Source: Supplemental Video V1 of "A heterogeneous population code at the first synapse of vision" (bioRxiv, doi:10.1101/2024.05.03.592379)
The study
The authors image glutamate release from cone synapses in living, immobilised 6-7 dpf zebrafish larvae by two-photon microscopy, and ask how individual cones encode light.

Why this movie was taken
It shows the raw recording method. Horizontal cells express the glutamate sensor SFiGluSnFR (greyscale, brighter when glutamate rises); their dendritic tips enter the cone pedicles and act as glutamate antennae. A single line through two neighbouring pedicles in the nasal outer retina of a 6 dpf larva was scanned at 1 kHz (128 pixels, 1 ms per line). Frames are therefore not ordinary pictures: left-right is position along the line, top-bottom is successive scans, probably 100 per frame as stated for the companion movie. Full-field amber light (590 nm) was given as a bright background with 40 ms off-steps. No clock or spatial scale is given. The black square at lower left (perhaps a stimulus marker) and the thin line at the right edge are not explained.

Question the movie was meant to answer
Does the glutamate signal at each pedicle change with the light stimulus, and how do the two pedicles compare?

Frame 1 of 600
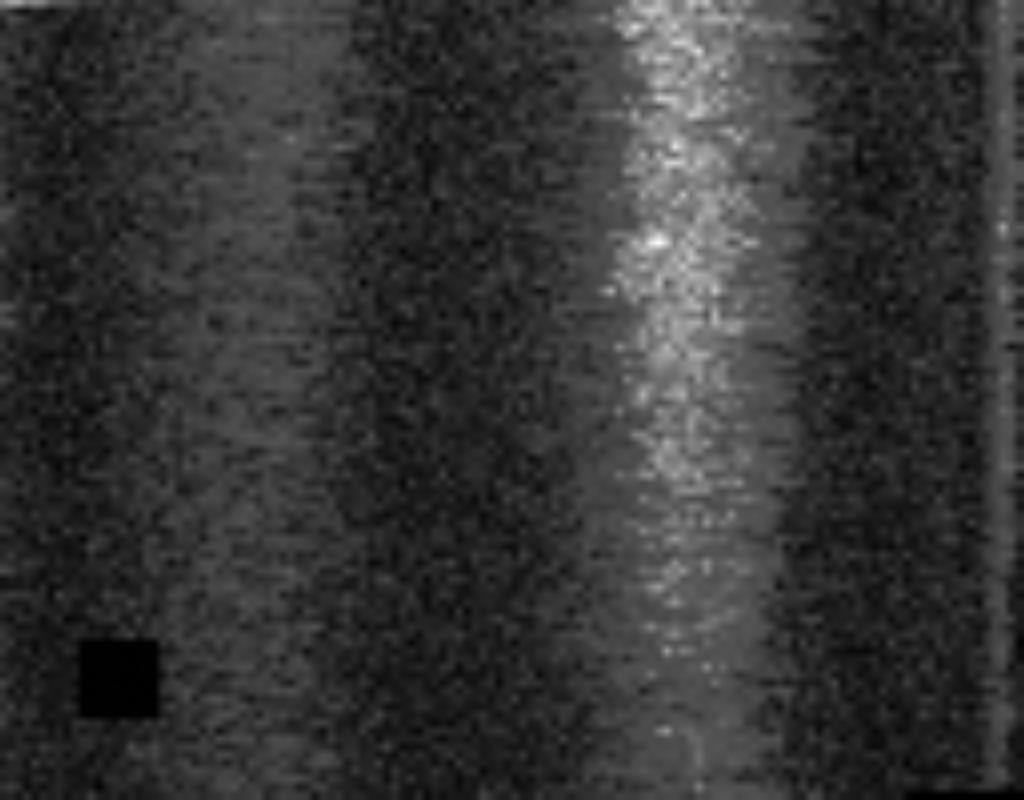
Two neighbouring cone terminals (pedicles) are being sampled through the horizontal-cell dendrites that push into them, close to the cones' ribbon synapses. SFiGluSnFR on those dendrites brightens when it binds glutamate, so each band reports glutamate in one pedicle's cleft, over time, rather than the cone's voltage or calcium. Cones are known to be depolarised in darkness and to release vesicles continuously. Light closes their transduction channels, hyperpolarises them, shuts calcium channels at the ribbon and slows release. Each 40 ms dark step from the amber background should therefore raise glutamate, and the return of light should lower it.

At the start the pedicles differ: one gives a faint signal, the other a bright core. Both fade together over roughly 100 ms if the assumed line count holds, the faint one losing about as large a share of its signal as the bright one. The companion recording of four other cones also starts with every terminal fading, so something common to the start of recording is likely: the scanning laser stimulating the cones or bleaching sensor, or a change of light just before. Release falling and glutamate leaving the cleft would fit the first and last of these. Sensor expression or position on the line could make one band brighter, so absolute brightness does not rank release. The cone types are unmarked, and one frame cannot tie the fade to the stimulus.

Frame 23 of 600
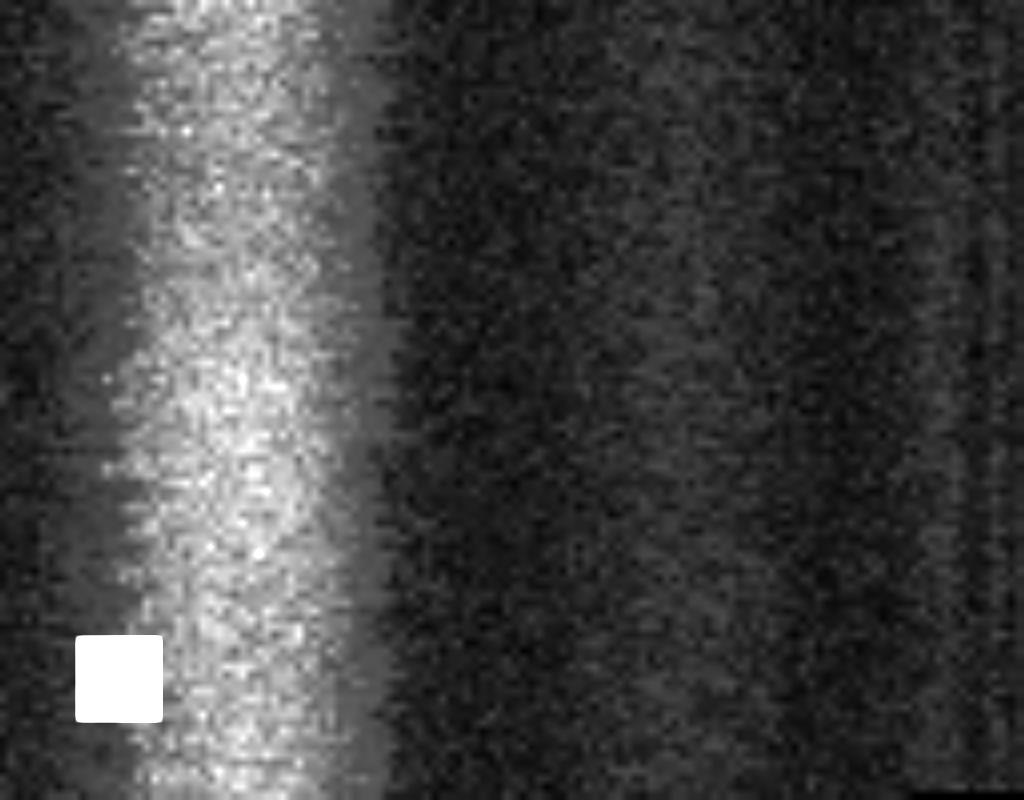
The two cones now respond in opposite directions, and in sequence: release stops at the bright pedicle first, and glutamate rises at its faint neighbour only afterwards. Before this, the bright pedicle's signal dipped after frame 1, recovered within about 0.3 s and then fluctuated around a plateau, so bleaching cannot be the whole cause of the early fade; a brief light-like response to the scanning laser is a better guess. The faint pedicle fell to a flat floor.

The square turns white in frame 21. The dimming pedicle's signal is half gone about 45 ms into that frame and nearly all gone by 115 ms, if the line count holds. Its neighbour starts rising at about 130 ms, climbs steeply midway through frame 22 and is very strong in 23. If white marks amber light, the dimming pedicle belongs to a directly stimulated cone, hyperpolarised and releasing less. The brightening one probably belongs to a cone insensitive to 590 nm: amber-driven cones would hyperpolarise the shared horizontal cells, relieving their inhibition of its calcium channels. Zebrafish green and blue cones are known to become opponent through horizontal cells [PMC9765393]. If white means darkness, the roles reverse. The delay suits an indirect route, though the frames do not show the circuit.

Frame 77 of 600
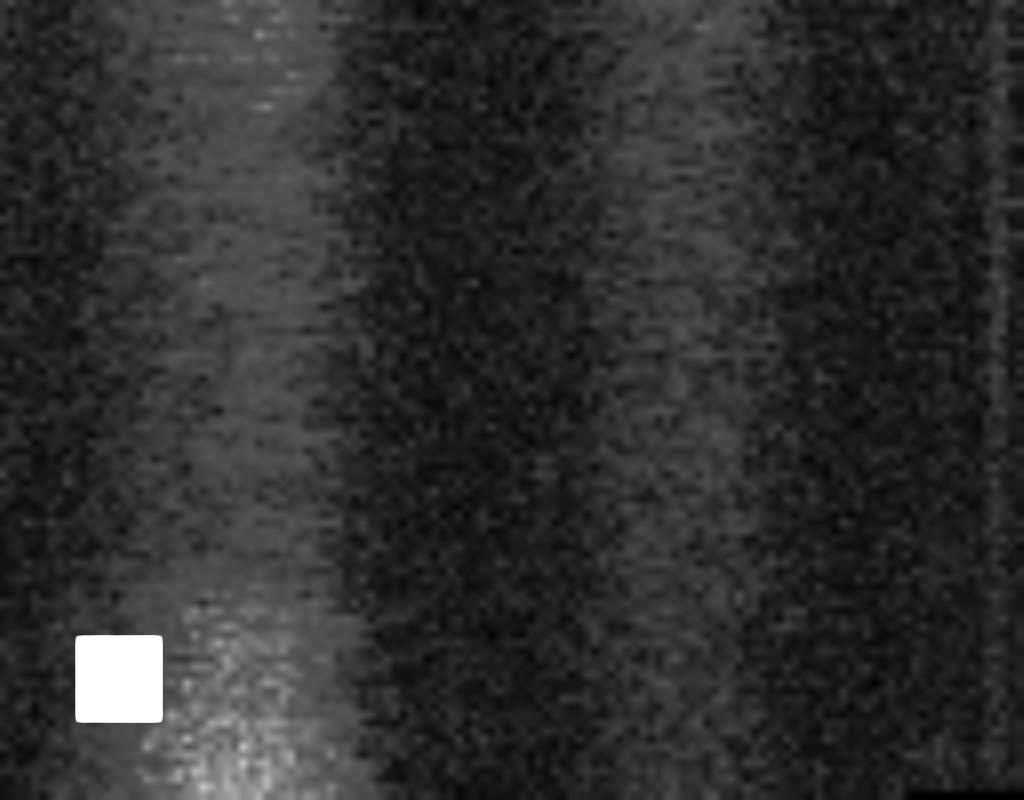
The neighbouring pedicle now behaves as an ordinary amber-sensitive cone, and its partner as the opponent one. When the marker turns black (frame 41), SFiGluSnFR at the neighbour jumps within a few scan lines and then decays, while the bright pedicle's signal starts to sink some 20 ms later and more gradually. Brief black against mostly white fits the off-step protocol, so white probably means amber light. Darkness would depolarise the neighbour, releasing ribbon-docked vesicles in a burst. The decay could reflect vesicle depletion, the light returning, or glutamate clearance. The partner's slower fall suits depolarised horizontal cells suppressing its calcium channels, though the frames cannot show this circuit.

The arrangement then reverses back, so bleaching cannot explain it, and the marker turns black every fifth frame with the same exchange, eight times from 41 to 76. In 77, one frame after such a step, the partner is low again and recovers late in the frame, while the neighbour is modestly raised. Recovery therefore lags the light by well over a 40 ms step.

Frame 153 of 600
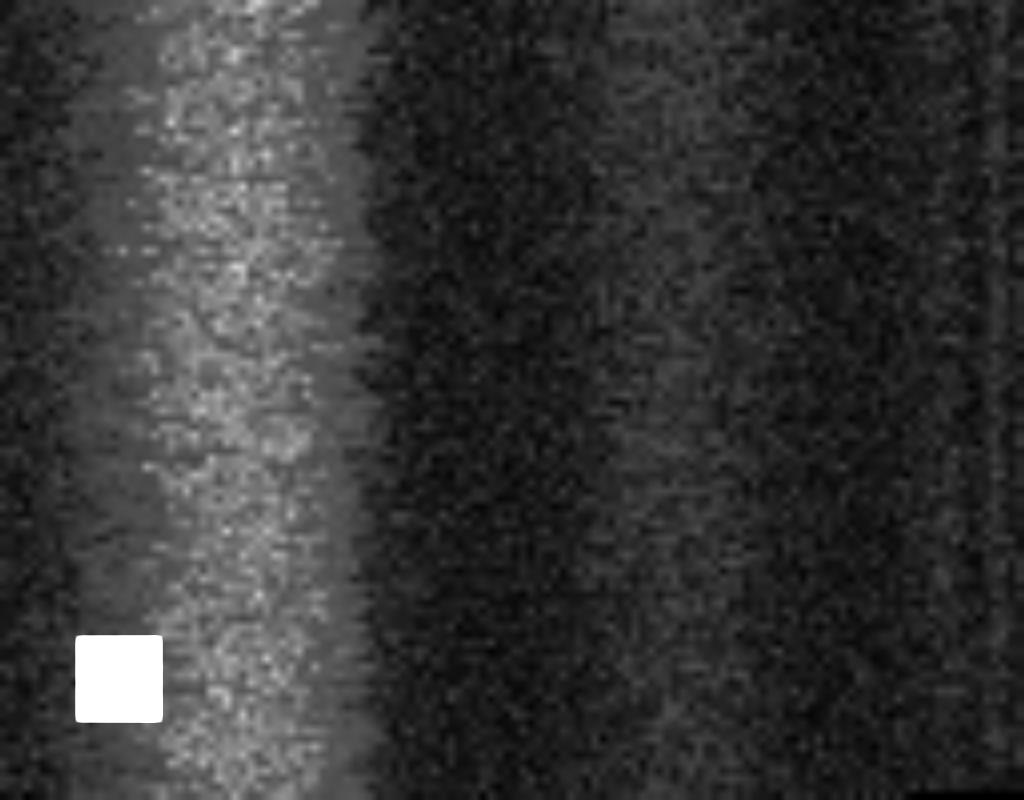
The two cones repeat the same opposed cycle at every dark step, which points to stimulus-locked synaptic control over chance tissue movement. The opponent cone is releasing strongly again by frame 90, but at frame 102 its cleft is low in glutamate while its amber-sensitive neighbour's signal is raised and fading. The opponent cone then recovers abruptly late in that frame, over roughly 10-20 ms if the line count holds, and at nearly the same phase as at frame 77. Both frames directly follow a black one, so the low state outlasts the dark step. That lag could combine phototransduction and horizontal-cell feedback delays; the fast upstroke suggests that docked vesicles were ready when calcium channels reopened.

Steps continue every five frames to 151, and the opponent cone pauses at each, so its strong signal at 115, 128, 140 and 153 is release between pauses. Its level between steps is slowly dropping, to about 128 grey levels from 142 over the first ten steps. The amber-sensitive cone's bursts stay nearly equal until 131, when one is larger; at 141 a second, stronger surge follows the first rise, and at 146 it is absent again. Extra vesicles are probably being recruited only on some steps.

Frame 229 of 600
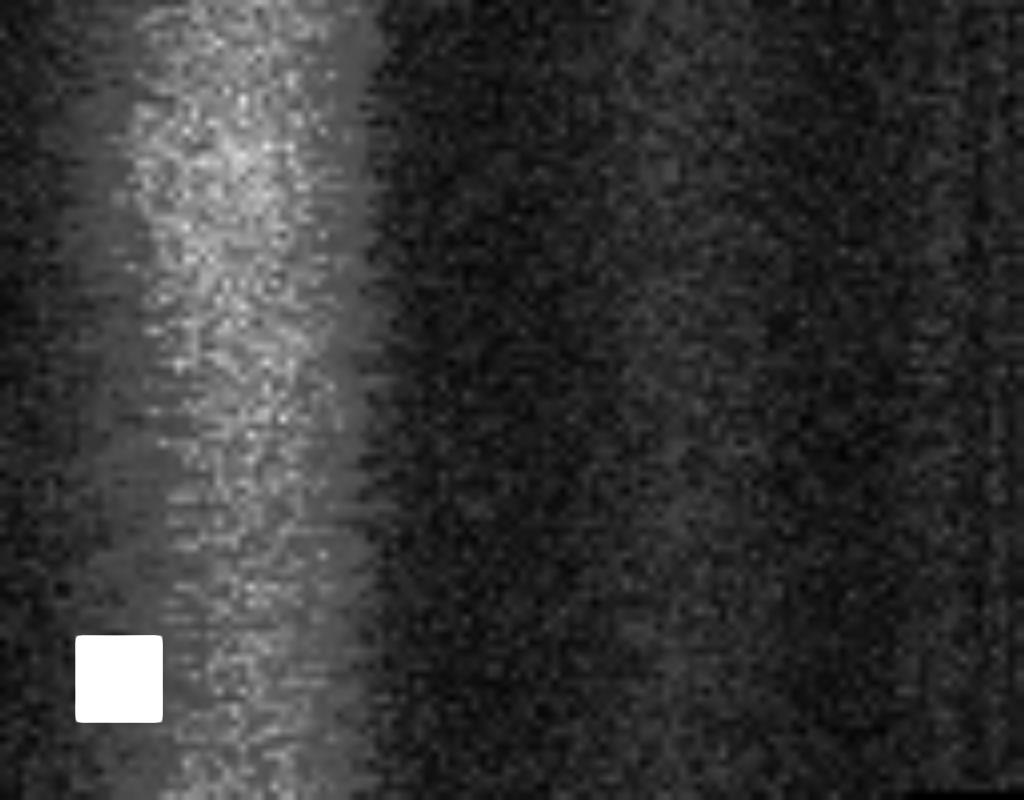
The two cones give matched dark responses every five frames (about 0.5 s), each in opposite directions. In frames 166, 191 and 216, all marked black, the amber-sensitive cone starts releasing about a third of the way down and peaks some 25-35 ms later if the line count holds, then declines. The opponent cone's glutamate begins to fall only 12-40 ms after that onset. That delay is what an indirect route would produce: the first cone's burst depolarises horizontal cells, which then suppress the opponent cone's calcium channels. In isolated fish retinas, fast horizontal-cell feedback builds with a time constant near 30 ms [PMC4028192]. Slow glutamate clearance or sensor unbinding could add to the lag.

The burst itself is growing. Its first rise keeps the height it had at the earliest steps, but a second surge about 17 ms later, seen only on some steps before, now appears on most and is strong from 216. Docked vesicles being released in larger numbers, or stronger depolarisation as the cone adapts to the flicker, could explain this; the line drifts slightly, so altered sampling is a weaker alternative.

In frames 178, 204 and 229 release is restored in the opponent cone and low in its neighbour.

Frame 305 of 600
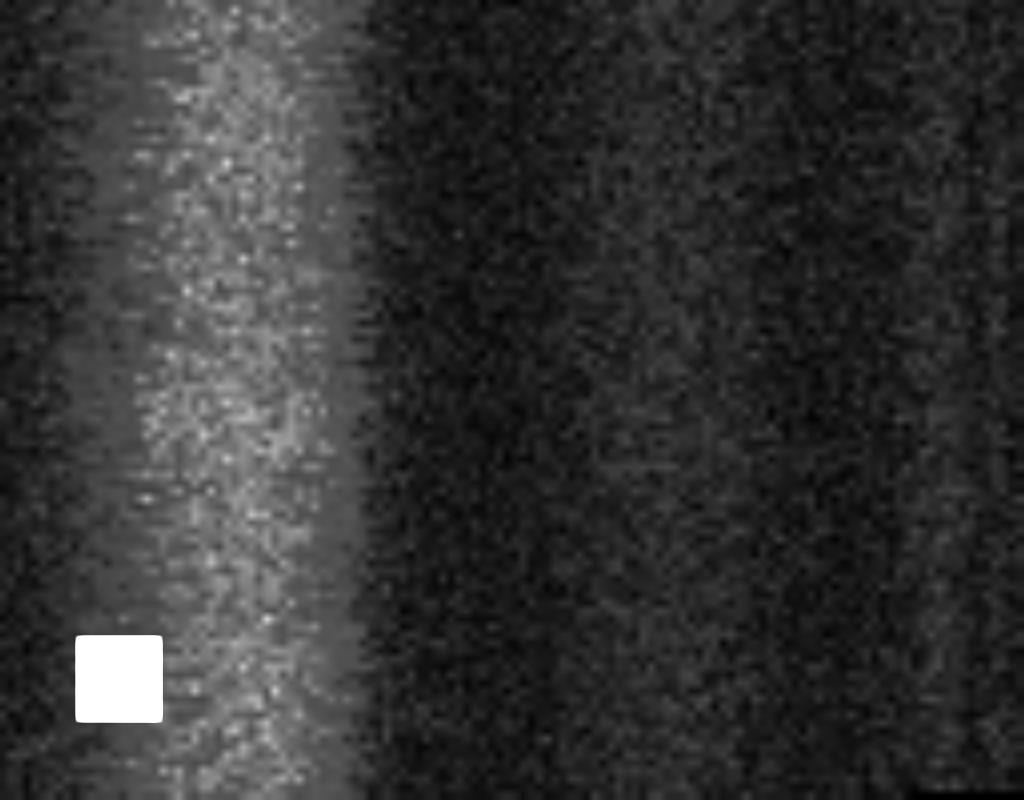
The opponent cone now shows a pause in release that long outlasts the dark step. In frames 242, 267 and 292, each directly after a black frame, its cleft starts low in glutamate and begins refilling about two-thirds of the way down. The refilling then proceeds at different speeds: half of the later level is reached about 175 ms after the black frame began in the first case, 204 ms in the second and 182 ms in the third, if the line count holds. The whole pause lasts about 110 ms at half depth, against a 40 ms step.

The amber-sensitive cone's signal is still raised at the top of these frames and sinks gradually as the opponent cone stays suppressed. Horizontal cells therefore probably remain depolarised until that glutamate falls, then release their inhibition, although phototransduction lag also contributes.

In frames 254, 280 and 305, between steps, the opponent cone releases strongly again while its neighbour stays low. Its average level has fallen by about a quarter from the first steps, measured above its dark floor, and by now is levelling off. Adaptation, slower ribbon resupply, firmer horizontal-cell inhibition or mild bleaching could explain this. The neighbour's dark bursts have meanwhile become large and regular.

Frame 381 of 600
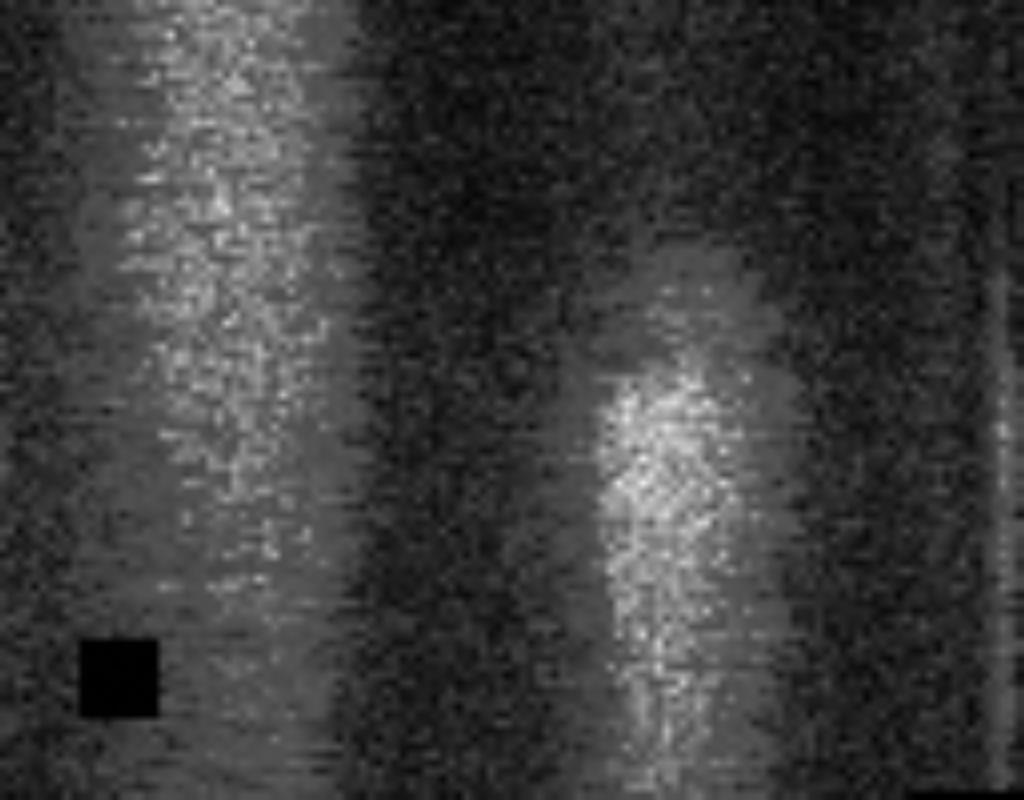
The amber-sensitive cone again answers darkness with a brief burst of release, and the marked frames 356 and 381 lie exactly five five-frame cycles apart, so the timing still holds. In both, its glutamate starts to rise about a third of the way down, surges again 17-20 ms later and peaks some 25 ms after onset if the line count holds, then tapers, while the opponent cone's cleft empties later. Bursts now vary only slightly from step to step, which suggests its releasable vesicles refill between steps.

The opponent cone's release is more variable. Frames 318, 343 and 368 fall at the same phase of the cycle, yet it builds gradually in 318, stays modest in 343 and becomes strong in 368. Fluctuating vesicle supply or horizontal-cell feedback could explain this. The strong return at 368 argues against bleaching as the whole cause of the weaker level at 305.

The thin edge line also brightens with both bursts. It shares the amber-sensitive cone's rapid fluctuations almost line for line, which separately releasing ribbons would not do, so it is probably the same pedicle caught again as the scan turns round.

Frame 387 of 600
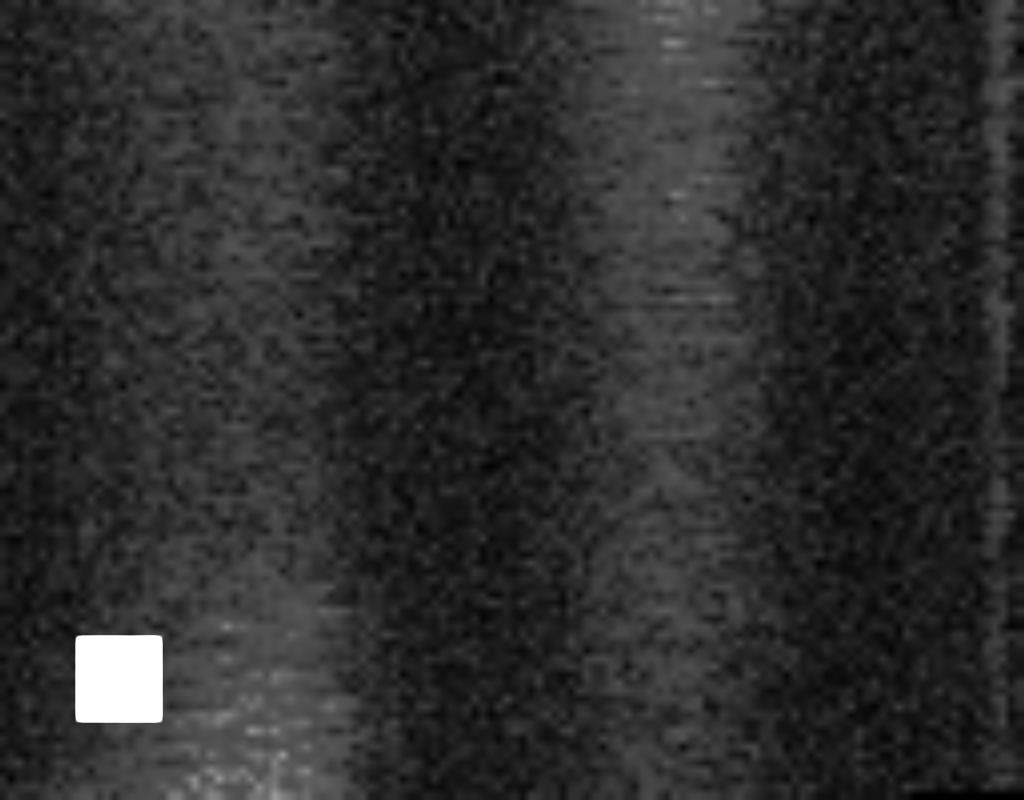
The two cones now show one complete cycle, frame by frame, so the five-frame period is seen directly: the marker is black at 381 and 386 and white between them. The amber-sensitive cone bursts in each dark frame, and its glutamate then drains through the next frame and stays low until the following step. The opponent cone does the reverse: its release stops, returns late in 382, and lasts through 385.

That release is not steady. It sags from late 384 into early 385, then rebuilds, with no marker change and no matching change in its neighbour. Such fluctuations run through both halves of this terminal together and without a sideways shift of the band, so a real change in glutamate is more likely than sideways movement. Uneven vesicle supply at its ribbon or shifting inhibition could cause it.

The opponent cone was already waning in 386, by about a third, before its neighbour's burst began. That early fall cannot come from the burst, although the rest could. Its refilling is later in 387 than in 382, by some 15 ms, and less complete when the frame ends, perhaps because inhibition lifted more slowly.

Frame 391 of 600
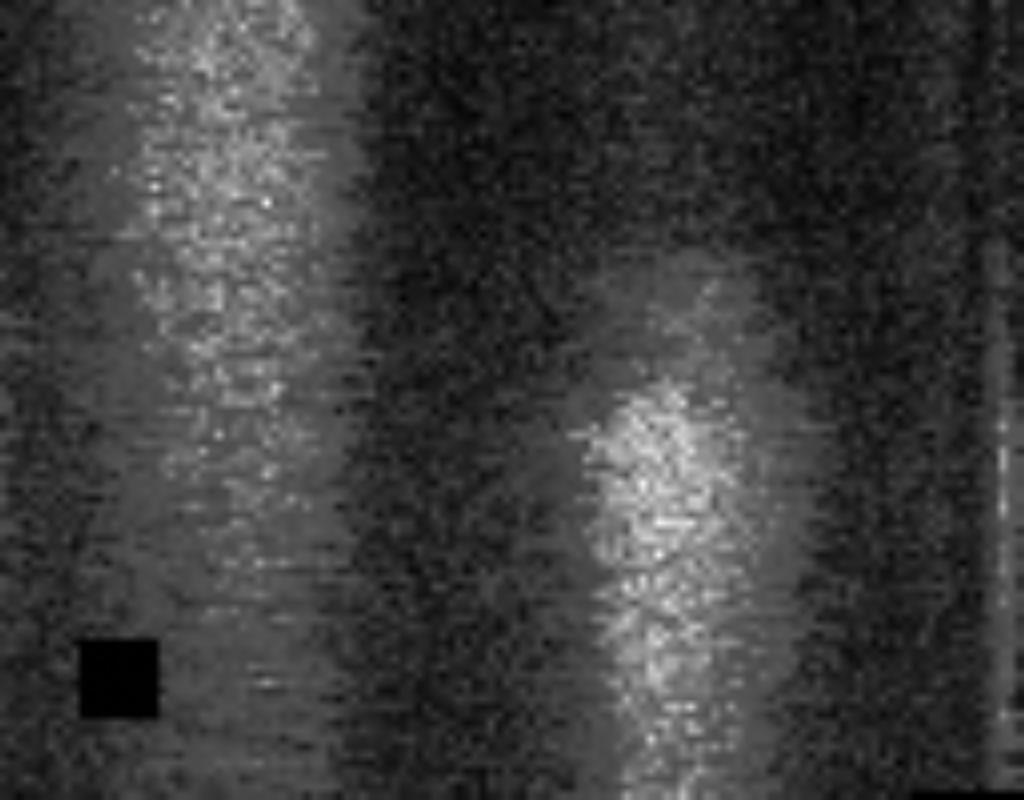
The two cones run through another full cycle, and this time the amber-sensitive cone clearly leads. In dark frame 391 its glutamate rises weakly about a third of the way down, surges some 15-20 ms later if the line count holds, then tapers. The opponent cone is still releasing as that burst begins, and only afterwards dwindles to a low level. This order again allows horizontal-cell feedback to carry the suppression. The early waning in 386 was therefore probably the opponent cone's own fluctuation in release, rather than a different circuit.

Between steps, the opponent cone completes in 388 the recovery begun in 387 and reaches full release. It does not hold this steadily: release dips mildly in the middle of 389 and more deeply in 390, losing about a quarter of its signal before partly rebuilding, much like the sag at 384-385. Light was constant, so uneven vesicle fusion or fluctuating inhibition is more likely than a stimulus effect. Its neighbour stays low throughout, as expected of a cone hyperpolarised by amber light.

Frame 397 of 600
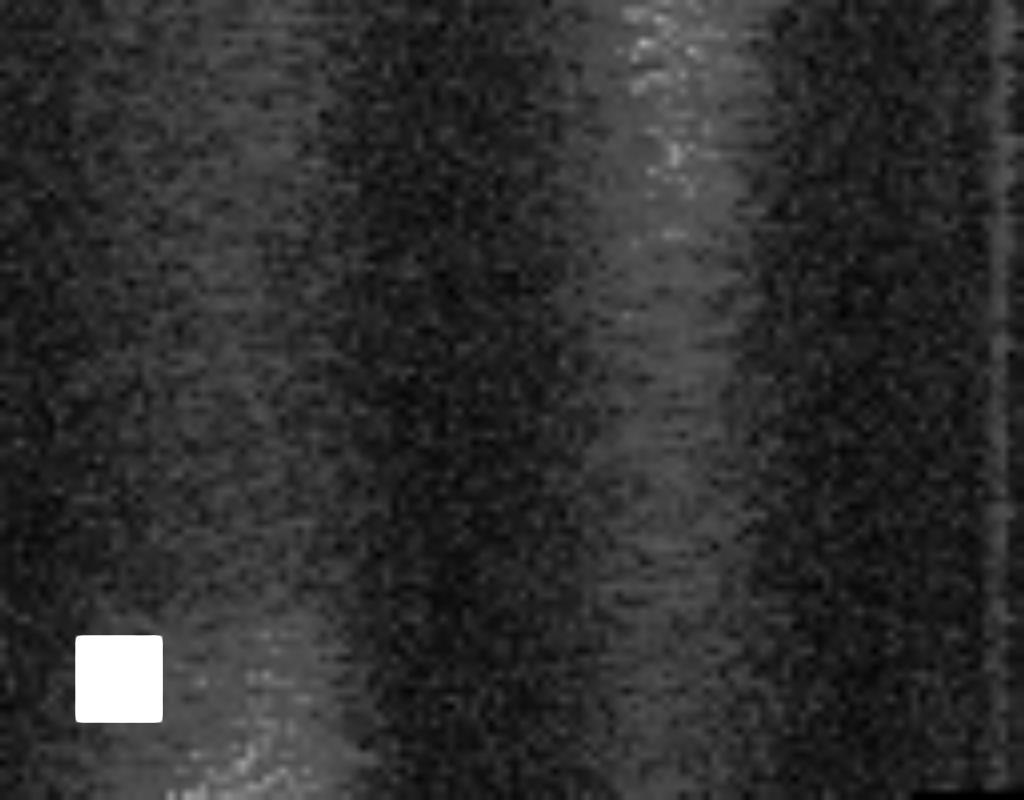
The two cones complete another opposed cycle, and the opponent cone's pause proves less fixed in length than its neighbour's burst. After the dark step in 391, its cleft stays low in glutamate through most of 392, refilling only in about the last fifth. After the step in 396, refilling starts about 70% of the way down 397 and reaches half its later level some 14 ms sooner, if the line count holds. The amber-sensitive cone's burst starts, peaks and drains at similar times in both cycles, so its residual glutamate alone does not set when the pause ends. Horizontal cells pool many cones, so their inhibition may lift at slightly different moments; chance vesicle fusion at the opponent cone's ribbon could add jitter.

From 393 to 395 the opponent cone releases strongly, with shallow dips in 394 and late in 395. In 396 it wanes as its neighbour's burst builds and is low by the frame's end, again compatible with feedback.

